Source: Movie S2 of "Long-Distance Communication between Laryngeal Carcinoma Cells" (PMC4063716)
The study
The authors grow primary cultures from a human laryngeal squamous cell carcinoma (LSCC) removed at surgery. They study thin membranous tubes, called tunneling tubes (TTs), that link distant cells: how they form, their structure, and their electrical and permeability properties. They sort TTs into five types by mode of formation; a TT2 is one formed by the extension of a rear lamellipodium attached to a remote cell.

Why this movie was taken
To watch one TT2 between live LSCC cells over time. No drug treatment or fluorescent marker is mentioned for it. It is a single grey-scale transmitted-light view, apparently DIC (the related figure panels are DIC; the movie caption does not say). Live imaging was done at 37°C in 5% CO2. The printed clock, read as minutes:seconds, runs from about 42 to 186 min; with 49 frames this is about 3 min per frame. What time zero means is not stated. Scale bar 50 µm.

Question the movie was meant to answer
What, if anything, changes in or along the tube between the cells over time?

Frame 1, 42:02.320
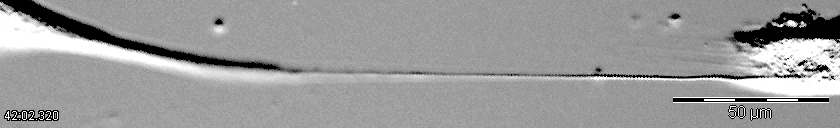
Two laryngeal carcinoma cells are joined by a TT2, a tube thought to form when a migrating cell's rear lamellipodium stays anchored to a remote cell and is drawn out as the cell body moves away. Such a tube is a plasma-membrane cylinder around a thin core of cytoplasm. In other squamous carcinoma cells these tubes contain both F-actin and microtubules and carry endosomal vesicles and autophagosomes (PMC5400557). Whether this tube is open at both ends cannot be seen here, and nothing is labelled, so contrast only reports local thickness and refractive index.

At this point the bridge is already built and appears continuous. One cell tapers over roughly 90 µm into a thick process, which narrows to a thread that runs about 150 µm to the thicker, granular body of the other cell. The thread does not end at that cell's margin: its line can be followed roughly 20 µm farther across the cell's edge, so it may run over or beneath it. Apart from a slight bend there, the thread is straight, which suggests tension and a largely suspended tube. Fine fibres fringe the second cell beside the tube, probably retraction fibres or filopodia. A tiny body sits at the thread nearer that cell; it could be cargo, a membrane swelling or attached debris. The movie will test whether anything travels along the tube, or whether it thins, shortens or breaks.

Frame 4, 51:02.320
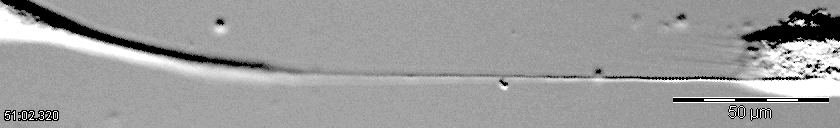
The tube lengthens slightly at both ends and thins, while the bridge stays continuous. The tapered process of the first cell withdraws its thick end about 5 µm, steadily over the 9 min. The granular cell's margin pulls back about 3–4 µm. Both rates are under about 1 µm/min, as expected for actomyosin-driven retraction or slow migration.

Over the same 9 min the tube loses about a third of its contrast beside the first cell and roughly a fifth farther along, while the small body beside it does not fade, so the tube is probably narrowing rather than leaving focus. The few per cent of added length cannot thin it that much. This fits a TT2 still being drawn out, with cytoplasm probably draining from the thread into one or both cells instead of being resupplied by the thick process.

Faint fibres remain in front of the receding margin, which favours retraction fibres over exploring filopodia. The thread stays straight, so it is probably still under tension.

The small body at the thread changes shape briefly but does not travel, so directed transport is not clear here. A new particle beside mid-tube appears only at the end; similar specks come and go in the medium, so it is probably drifting debris rather than cargo.

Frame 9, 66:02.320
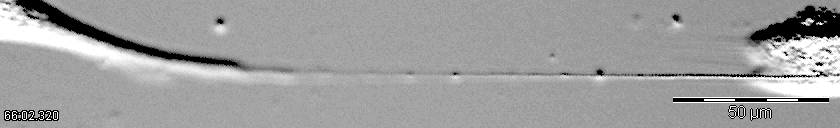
A small body becomes distinct on the thinning thread and moves along it toward the granular cell, the first clear directed movement on this tube. It is faint at about 57 min, then clearer, and covers roughly 7 µm in 9 min at a steady 0.8 µm/min. Two more bodies are visible by 66 min, one on each side of it. Meanwhile the tube loses about another 40% of its contrast beside the first cell and about a third near the older body. The bodies may be cargo unmasked as the tube narrows, or membrane and cytoplasm gathered into beads, as nanotubes form elsewhere (PMC7018976); particles carried on the surface are not excluded.

Free kinesin runs are tens of times faster, but mitochondria in nanotubes between cardiac cells average only about 1 µm/min and need microtubules and the kinesin KIF5B (PMC5833423). Interrupted motor transport therefore fits as well as slow actin- or membrane-coupled flow. The older body stays fixed and may be on the dish, so it does not show whether the thread itself slides.

The first cell's thick process pauses until about 57 min, then withdraws about 9 to 10 µm, leaving a thinner segment ahead of it. The body moves in the opposite direction, so draining toward the first cell alone does not explain it. The granular cell's margin recedes only about 2 µm, and the bridge remains continuous.

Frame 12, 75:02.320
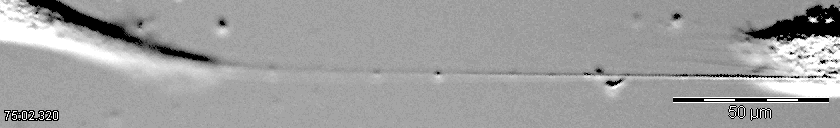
The first cell keeps drawing in its thick process, now continuously: its end withdraws about 9 µm at a steady 1 µm/min. The granular cell's margin barely moves, so the thin tube lengthens mainly from the first cell's side. The same process is already starting to protrude sideways. A ruffle lifts from one flank at 69–72 min, and a thin sheet spreads from the other by 75 min, so the thick process is probably both retracting and flattening into a lamella.

Bodies on the tube now move in both directions. Two mid-tube bodies shift about 6 and 11 µm toward the first cell, both fastest at 69–72 min, while another approaches the granular cell by about 7 µm, mostly after 72 min. The older body stays put. The shared timing of the first pair hints that this segment is stretching or flowing with the retraction, but the opposing movement needs local flow or separate transport. Whether the bodies are cargo, membrane swellings or surface particles is still open. The tube goes on thinning, most clearly toward the granular cell.

The large particle beside the tube appears only at the end and may be debris.

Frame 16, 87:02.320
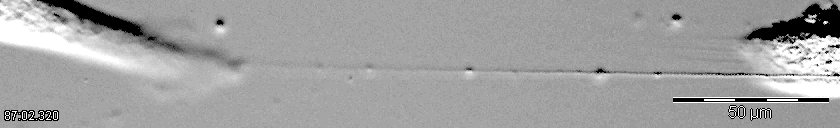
The tube now carries small bodies past one another while staying connected, the clearest sign so far of selective movement along it. One body advances about 10 µm toward the granular cell, at first about 0.5 µm/min and then 1.2 µm/min after 81 min. A smaller one seems to pass the nearly stationary older body and pulls about 18 µm beyond it, at roughly 2 µm/min. Meanwhile, a body nearer the first cell drifts about 2–3 µm toward that cell and then stalls. Such unequal speeds argue against the whole thread sliding; motor transport with pauses or local membrane flow could explain them, inside or on the tube.

The first cell stops shortening its process. The formerly thick end becomes lower in contrast, while a thin sheet spreads around it and reaches the tube base, probably a flattening lamella. Because transport continues without withdrawal, retraction is unlikely to be its main driver. The granular cell's margin holds still, and the large particle leaves the tube, supporting debris.

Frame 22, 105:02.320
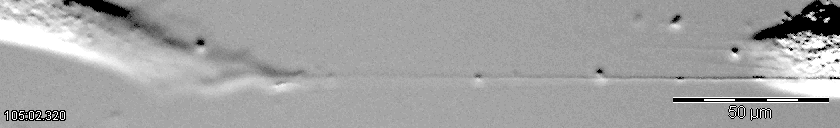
The tube carries bodies up to the granular cell's margin while the first cell reverses and spreads back along it. The leading body travels about 32 µm at an uneven 1–2.4 µm/min, averaging 1.8, and reaches that margin; entry into the cytoplasm cannot be seen. A second follows, covering about 20 µm from 90 min at 1.3 µm/min. Another creeps about 12 µm toward the first cell, while a mid-tube body goes forward, then partly back. Such divergence fits motor transport with pauses, though membrane flow remains possible.

The tube stops thinning by about 105 min, after losing roughly 60–85% of its starting contrast along its length. Its exposed span has lengthened by at most about a quarter, so stretching alone is too little; most of its content has probably drained into the cells.

The first cell's lamella advances about 20 µm over the tube base, fastest at 93–102 min, then folds at its edge, probably ruffling. Between 90 and 96 min it pulls in a particle that had sat on the dish, then carries it rearward at about 0.3 µm/min, as actin retrograde flow would. Actin-driven protrusion thus likely explains the advance, and the thin segment shortens by overgrowth. The granular cell's margin recedes about 3–4 µm.

The tube swings sideways, most at the first cell's end, but the stationary older body does not follow, so it is probably stuck to the dish.

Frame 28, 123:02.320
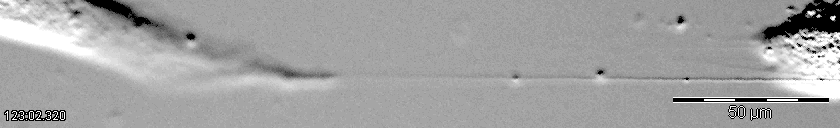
The tube now carries its bodies in one direction, toward the granular cell, but at independent paces. The leading body crosses that cell's margin at about 2–3 µm/min, and a second follows it, covering about 35 µm in 15 min. A third emerges beside the stuck older body and accelerates from roughly 0.5 to 2.5 µm/min. The mid-tube body creeps about 3 µm, pauses, then advances another 9 µm after 117 min. The last two speed up together, hinting at shared membrane flow or tension, but the unequal speeds still fit intermittent motor transport better than wholesale sliding.

The bodies keep moving along the tube's line after they pass the granular cell's margin, so reaching the margin is not delivery: the tube may run over or beneath this cell, or join it farther in. That margin recedes slowly, about 3–5 µm, uncovering a little more tube.

The first cell's leading tip gains about 9 µm over the tube base by 108 min, then only fluctuates, so protrusion has largely stalled. The particle it picked up drifts about 3 µm rearward and stops by about 114 min. The tube stays straight and continuous and thins no further.

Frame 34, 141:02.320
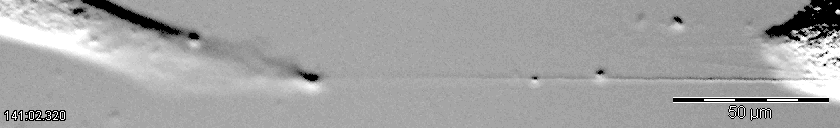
The tube still moves bodies toward the granular cell, but their paces diverge further. The third body covers about 6 µm by 126 min, then about 14 µm in the next 3 min, nearly 5 µm/min, and is not recognisable as it reaches that cell's margin afterward. The mid-tube body creeps only about 6.5 µm by 135 min at roughly 0.5 µm/min, then stalls. This weakens the earlier hint of shared flow or tension driving both; intermittent motor transport fits better, though local membrane flow remains possible. A fainter body past the stuck one creeps about 5 µm toward the granular cell from 132 min.

The first cell's tip holds until 135 min while its edge ruffles, then withdraws about 7 µm and condenses into a dense knob at the tube base. Actomyosin contraction probably gathers or folds the lamella there, re-exposing some thin tube. Farther back, the cell's thick ridge re-forms and extends about 6–9 µm to the captured particle, so cytoplasm is probably moving forward behind the lamella even as the tip pulls back. The thread stays straight and connected, and the granular cell's margin recedes at most 1–3 µm while its granules rearrange.

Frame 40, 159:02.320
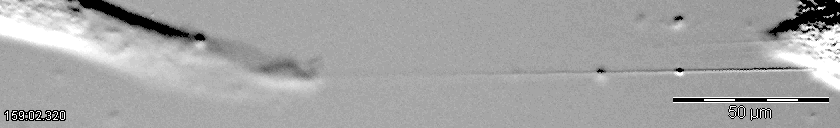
The granular cell pulls a thin margin off the tube, exposing more of it, while the tube carries its mid-tube body rapidly toward that cell. Between 150 and 153 min the margin around the tube recedes about 10–12 µm, abruptly compared with its slow earlier creep, then edges back about 4 µm by 159 min. The tube now meets the cell farther in, supporting the idea that it ran over or beneath a flat lamella. Release of adhesions and actomyosin contraction probably drive this. The tube shifts sideways about 3 µm at that end. Its stretch beside the margin gains contrast from 150 min and peaks at 156 min at about twice its earlier value, perhaps from gathered membrane or cytoplasm.

The mid-tube body backs up about 3–4 µm, jumps 15 µm by 147 min, pauses, then covers about 35 µm from 150 to 159 min, passing the stuck body, which stays put as the tube swings into line with it. A fainter body ahead of it covers about 15 µm from 141 to 147 min and nears the margin. Reversal and a run before the retraction favour motor transport, although retraction could assist the later run. The first cell's knob loosens into ruffles without net tip advance.

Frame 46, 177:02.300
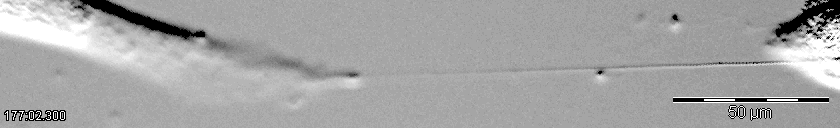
The tube carries its mid-tube body the rest of the way to the granular cell at its fastest pace yet, about 38 µm in 6 min (6–6.5 µm/min). The body elongates as it reaches the margin at 165 min, and then I cannot recognise it. This run continues while that margin advances toward it, so retraction is not needed to drive it. Motor transport or local membrane flow remain likely: mitochondria in other nanotubes move in jumps of up to about 15 µm/min (PMC5833423). Uptake into the cytoplasm is not shown, and by 177 min the tube's line is again traceable across the cell, as if running over or beneath it.

The tube's dense stretch beside the margin loses about 40% of its contrast by 165 min and then only fluctuates, perhaps as the gathered membrane or cytoplasm redistributes. The tube also swings about 2 µm at that end, leaving the stuck body beside it.

Both cells now cover more of the tube again: the granular cell re-spreads about 6–8 µm, and the first cell's ruffling tip gains about 13 µm, mostly by 171 min, then slows as a compact knob. Actin-driven protrusion probably does this, shortening the exposed span without breaking the connection.

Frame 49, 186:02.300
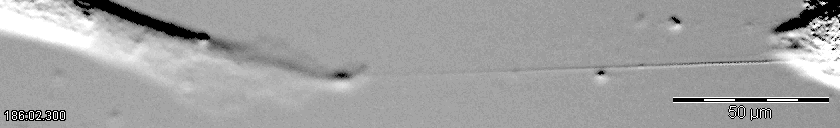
The tube keeps carrying small bodies to the end, but its traffic slows after the fast run. A small body, distinct just past the stuck body by 180 min, creeps about 4–5 µm toward the granular cell in 6 min (roughly 0.7 µm/min), within the range of the earlier slow movers. A faint mark farther toward the first cell stays put, but it also keeps its place when the tube swings, so it is probably on the dish and says nothing about transport. With only one body left to follow, this stretch does not separate intermittent motor transport from local membrane flow.

The first cell's tip stops advancing. It holds until 180 min, then its dense knob shifts back about 3–4 µm by 183 min, while a thin extension reaches along the tube and by 186 min tilts off its line. This is probably a ruffle lifting as actin protrusion loses its grip and actomyosin gathers the lamella behind it.

The granular cell's margin shows no net movement. The tube stays straight and continuous, still far fainter than at the start, so over the movie the connection outlasts thinning, retraction and re-spreading at both ends. Cytoplasmic continuity or cargo uptake remains unproven.

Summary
The two laryngeal carcinoma cells stay joined by a straight, apparently taut tube throughout (42–186 min), while the tube thins, each end remodels and small bodies travel between them. From 42 to about 105 min the tube loses roughly 60–85% of its contrast along its length, then levels off, probably because cytoplasm drains out of it. From 42 to 75 min the first cell withdraws its thick process at up to 1 µm/min, lengthening the thin span, probably by actomyosin contraction. A thin lamella starts to spread from that process by 69–75 min and advances along the tube, fastest at 93–102 min. The first cell later alternates between pulling back and advancing, ending with a dense knob at the tube base. The granular cell's margin recedes slowly, abruptly uncovers more tube at 150–153 min, then partly re-spreads.

Bodies become distinct and move along the tube at about 57–66 min. Some initially move toward the first cell, but later traffic runs mostly toward the granular cell, at about 0.5–6.5 µm/min, with pauses and brief reversals. Microtubule-based transport of mitochondria in other nanotubes is similarly slow and jumpy (PMC5833423), so intermittent motors probably explain this, but membrane flow is possible. One body, nearer the granular cell, never moves even as the tube swings past it, so it is probably stuck to the dish.

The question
The movie answers partly. It clearly shows that the tube persists while it fades to a much fainter thread, and that its exposed length changes: longer at 75 min than at 42, then shortened from the first cell's side by 105 and 186 min. It also shows bodies moving along the tube independently; one advances from mid-tube at 105 min to well past the stuck body at 159 min, and by 186 min it is gone from the exposed span. Contrast is not a calibrated thickness, so how much the tube narrowed is not measured. Nor does the movie show whether the bodies are organelles, membrane swellings or surface particles, whether they enter either cell, or whether the cytoplasm is continuous. The tube's formation was not filmed, so its TT2 origin rests on the background.

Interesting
1. The bodies become distinct as the tube thins, and their traffic becomes biased toward the granular cell. Thinning could unmask cargo or bead the membrane; the bias could reflect polarised microtubules or actin, or net membrane flow. Thinning is certain as a loss of contrast and the bias fairly clear for these few bodies, but both causes are uncertain. Labelling mitochondria, lysosomes, membrane and microtubules, then depolymerising microtubules or actin separately, would test it.

2. The first cell switches from retraction to advancing along the tube. The tube could guide protrusion, or its tension could trigger it; chance re-spreading is also possible. The reversal is certain, guidance only a guess. Laser-cutting the tube and tracking lamella direction, with F-actin labelled, would test it.

3. The tube's line continues across the granular cell from the start, and that cell's margin snaps back from it at 150–153 min. The tube may therefore lie over or beneath the lamella, joining farther in or not fusing at all. I am moderately confident. Confocal or electron microscopy of the junction, and dye injection or paired electrical recording, would distinguish these.

